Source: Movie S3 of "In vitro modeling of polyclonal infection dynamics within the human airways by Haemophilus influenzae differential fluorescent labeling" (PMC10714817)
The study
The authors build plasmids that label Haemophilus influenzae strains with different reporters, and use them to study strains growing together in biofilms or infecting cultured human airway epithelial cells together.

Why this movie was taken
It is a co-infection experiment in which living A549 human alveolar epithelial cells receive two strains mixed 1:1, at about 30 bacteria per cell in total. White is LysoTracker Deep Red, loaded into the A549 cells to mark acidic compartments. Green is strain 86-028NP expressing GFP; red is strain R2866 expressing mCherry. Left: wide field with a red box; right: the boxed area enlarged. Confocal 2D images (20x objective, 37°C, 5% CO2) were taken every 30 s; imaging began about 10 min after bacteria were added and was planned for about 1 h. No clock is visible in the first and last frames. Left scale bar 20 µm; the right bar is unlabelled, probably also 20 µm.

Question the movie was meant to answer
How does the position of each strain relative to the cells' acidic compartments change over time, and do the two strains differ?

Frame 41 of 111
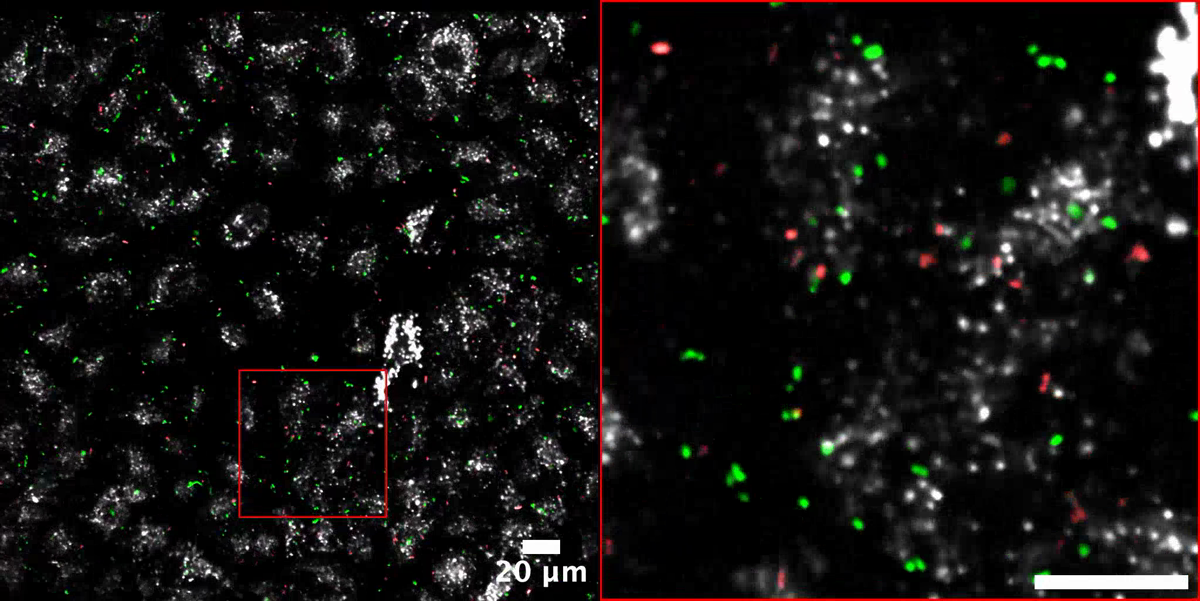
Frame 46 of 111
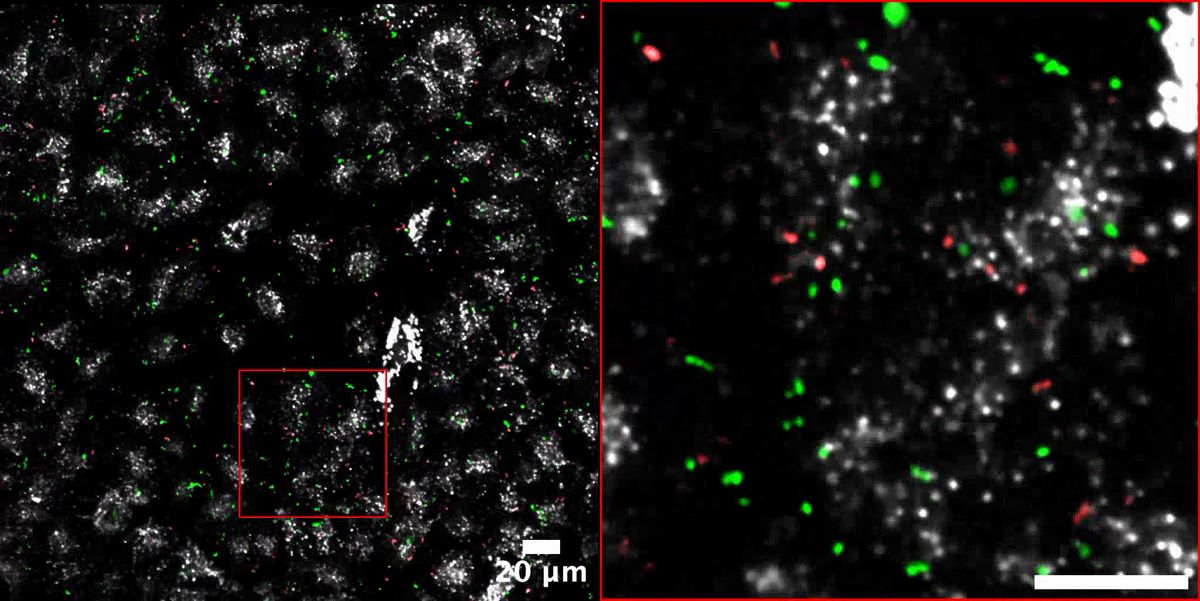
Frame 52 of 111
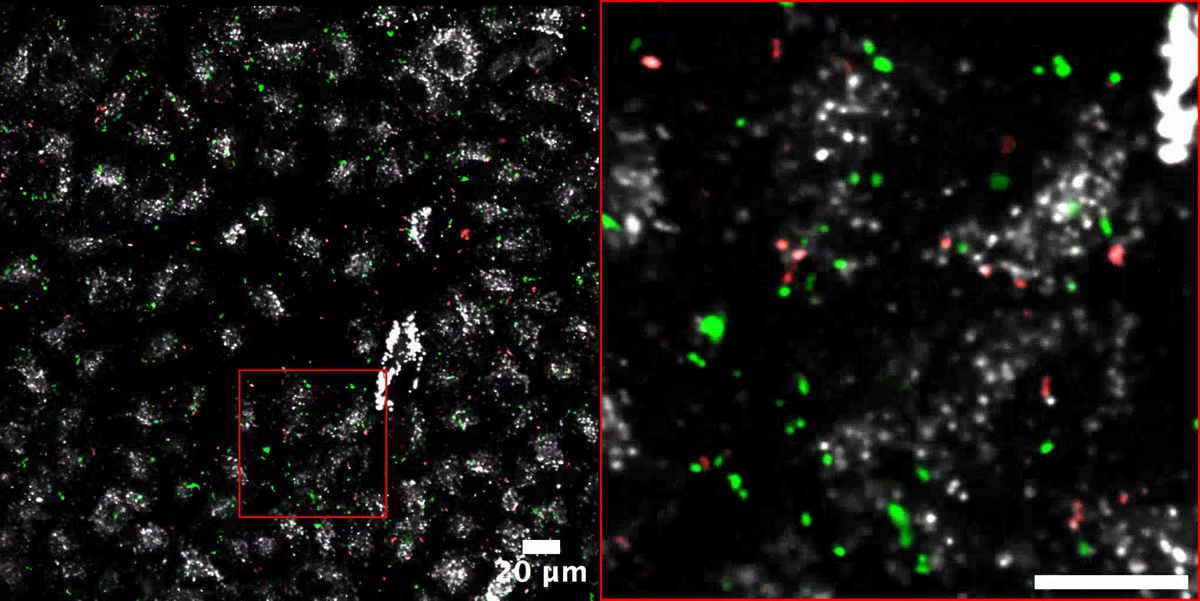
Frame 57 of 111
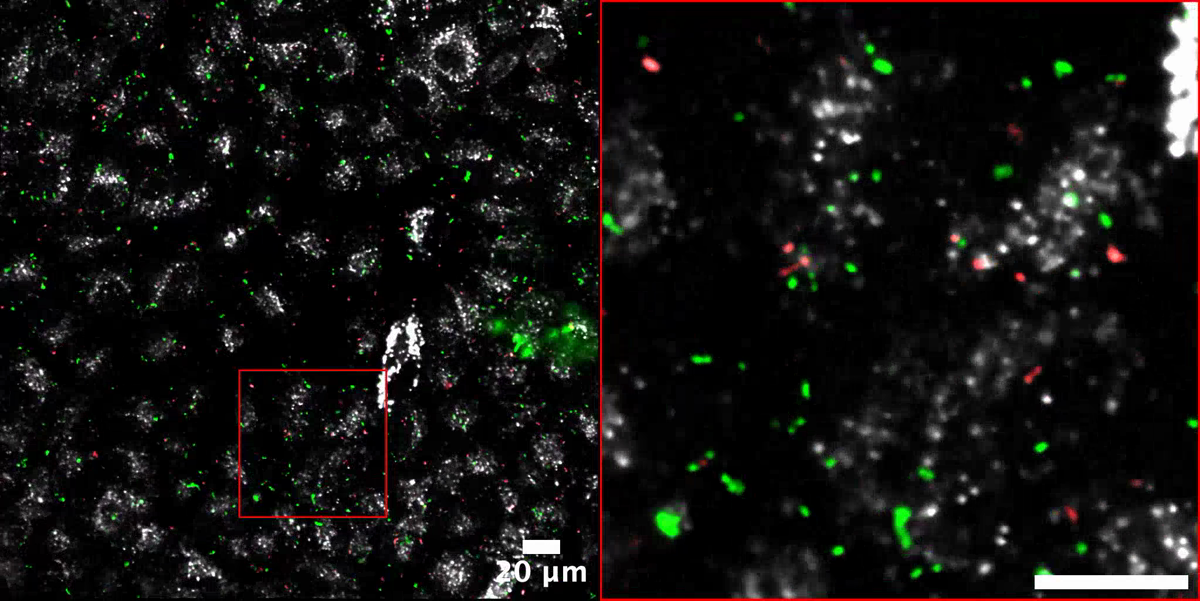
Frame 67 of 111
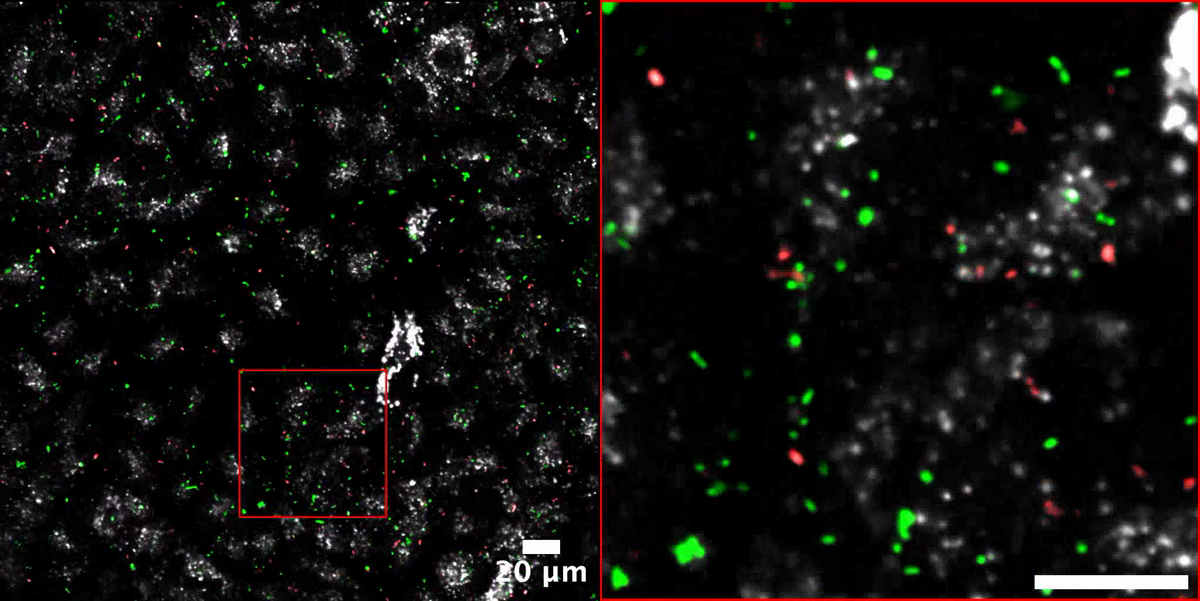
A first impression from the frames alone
An attached 86-028NP cell lengthens, becomes two-lobed and ends as two neighbours: possible division on the host cell. One compact 86-028NP body holds this site early. It looks longer or bilobed around 41-54, elongated again at 63-67, then appears as two bodies from about 70 that remain side by side and move slightly apart to the end. The notes mention 'two 86-028NP cells' without giving their origin. The sequence takes tens of minutes, a plausible time for growth, unlike the clumps that arrive in 30 s. A rod tilting from upright to flat plus a newly landed neighbour could look the same. If it is division, part of the rise in bacterial number is replication of adherent cells.

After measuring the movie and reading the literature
One attached bacterium visibly becomes two
At one spot on one human lung cell, a single green Haemophilus body pinched and separated into two equal neighbours within a few minutes with no other bacterium arriving, which looks like the end of a cell division, but whether it first grew there could not be shown.

The deciding tests for division, a septum marker, depth and an inhibitor, cannot be run on this movie. The one growth test that could be run did not favour growth. The claim below is therefore limited to one event.

The first reader saw a green 86-028NP body, above a large red R2866 body, turn into two. Frame by frame this is real. It is compact in frames 20-35, a longer rod in 44-56, shorter in 57-60, elongated in 61-66, pinched from 67, and two bodies from about 73 to the end.

Fitting two blurred spots shows separation rising in every frame from 66 to 74, from 1.0 to 2.9 µm, then levelling. The brightness between the lobes falls to almost nothing. The axis barely turns, total green does not jump, the two products match, and no other green object approaches. Both refuting conditions set by the first reader, an arriving neighbour or a sudden doubling, are not met.

The earlier 'lengthening' is weaker. The site brightened 1.45-fold by frames 44-56, but two of 19 other green bodies brightened more, and nearby white organelles brightened and dimmed alongside. Tilt or focus could make those changes; another body in the same movie flips reversibly between round and two-lobed. The target also shed a small companion in frames 9-12, so it landed as a clump.

I read the final separation as the end of division, or late cleavage of a pair, at about 62%. The bacteria came from exponential culture, so cells close to dividing were added and need not have grown much on the host. Growth of one cell there is about 35%. Two stuck bacteria parting is the main rival, at 28%.

Repeats are few. Of seven green split-like calls in this movie, one is clean, the target. One red R2866 rod also seems to separate near frame 20, unmeasured. None of three other movies gives a clean case. Split calls outnumber merge calls in this movie, 7 of 64 births to 2 of 37 ends in green, too few to decide anything.

The passages read in the paper do not report it. Fig 5 measures only overlap with LysoTracker, and Figs S2-S4 show broth growth, biofilm and still images, and endpoint invasion. Nearest is PMC2669173, where Helicobacter pylori was filmed dividing on epithelium. What is left is a single clear example of ordinary behaviour in NTHi, and a caution that arrival and replication are not separated in the paper's infection rate.

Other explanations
(1) Parting of two separate bacteria that landed stuck together, about 28%. For: a companion detached from the same body at frames 9-12; clumps shuffle and split elsewhere; fast final separation; no specific growth signal. Against: single-peaked for about 45 frames, only about 1.5 products' worth of green. It cannot be cleanly told from late cleavage. (2) Tilt or focus only, no separation, about 6%. For: a second S3 body goes from 0.38 to 1.56 µm between frames 52 and 54, back to 0.76 at 64, out by 76, back to 1.13 at 88, then 2.5-3.1 by 104-110, so tilt mimics this reversibly; it probably explains the changes at 41-60 at the target. Against: the gap empties and does not close in frames 74-111. (3) A second bacterium landing, about 3%: no jump in total, no approaching object. (4) Display, registration or frame artefact, below 1%: no repeated frames, neighbours do not double together.

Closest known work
PMC2669173 (opened), the nearest: Helicobacter pylori seen elongating and dividing while attached to epithelial cells, over several cycles. Same: an adherent bacterium becoming two on a host cell, followed in time. Differs: species; washed cells, images at 1-2 min, many cells, doubling about 4 h. Left as new: only that one such separation can be seen for NTHi on A549 cells, n = 1. PMC10167379 (passages read): over 99% of NTHi associated with Calu-3 cells are adherent, extracellular bacteria multiply in the medium, internal numbers decline; counts, not single-cell division. PMC13265617 (passages read): NTHi growth rates and infection fitness by counts. PMC3093365 (search result only, not opened): H. pylori surface microcolonies. Searches for H. influenzae division movies returned none, in PMC titles and abstracts only.

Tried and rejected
Split versus merge counts, time reversed as null: S3 green 7 of 64 births against 2 of 37 ends; S4 green 4 of 44 against 2 of 28; S2 green 1 of 21 against 1 of 11; S3 red 1 of 37 against 0 of 30; S4 red 3 of 80 against 3 of 38; S1 red 1 of 11 against 0 of 7. No population claim is possible. Viewing: of 7 S3 green checks is clean (the target), 1 possible (frame 95), 1 ambiguous and reversible, the rest landings or clumps; S4 green and S2 green none. Red: S3 1 of 1 looks like a rod separating near frame 20 in a few minutes, not fitted; S4 0 of 3, S1 0 of 1, a single saturated blob. Growth control against other bodies did not support growth. A threshold length track lost one product after frame 80 and was replaced by the fit. Separations below about 0.7 µm are blur. The wide-field panel was too coarse. A first script failed on a missing module.

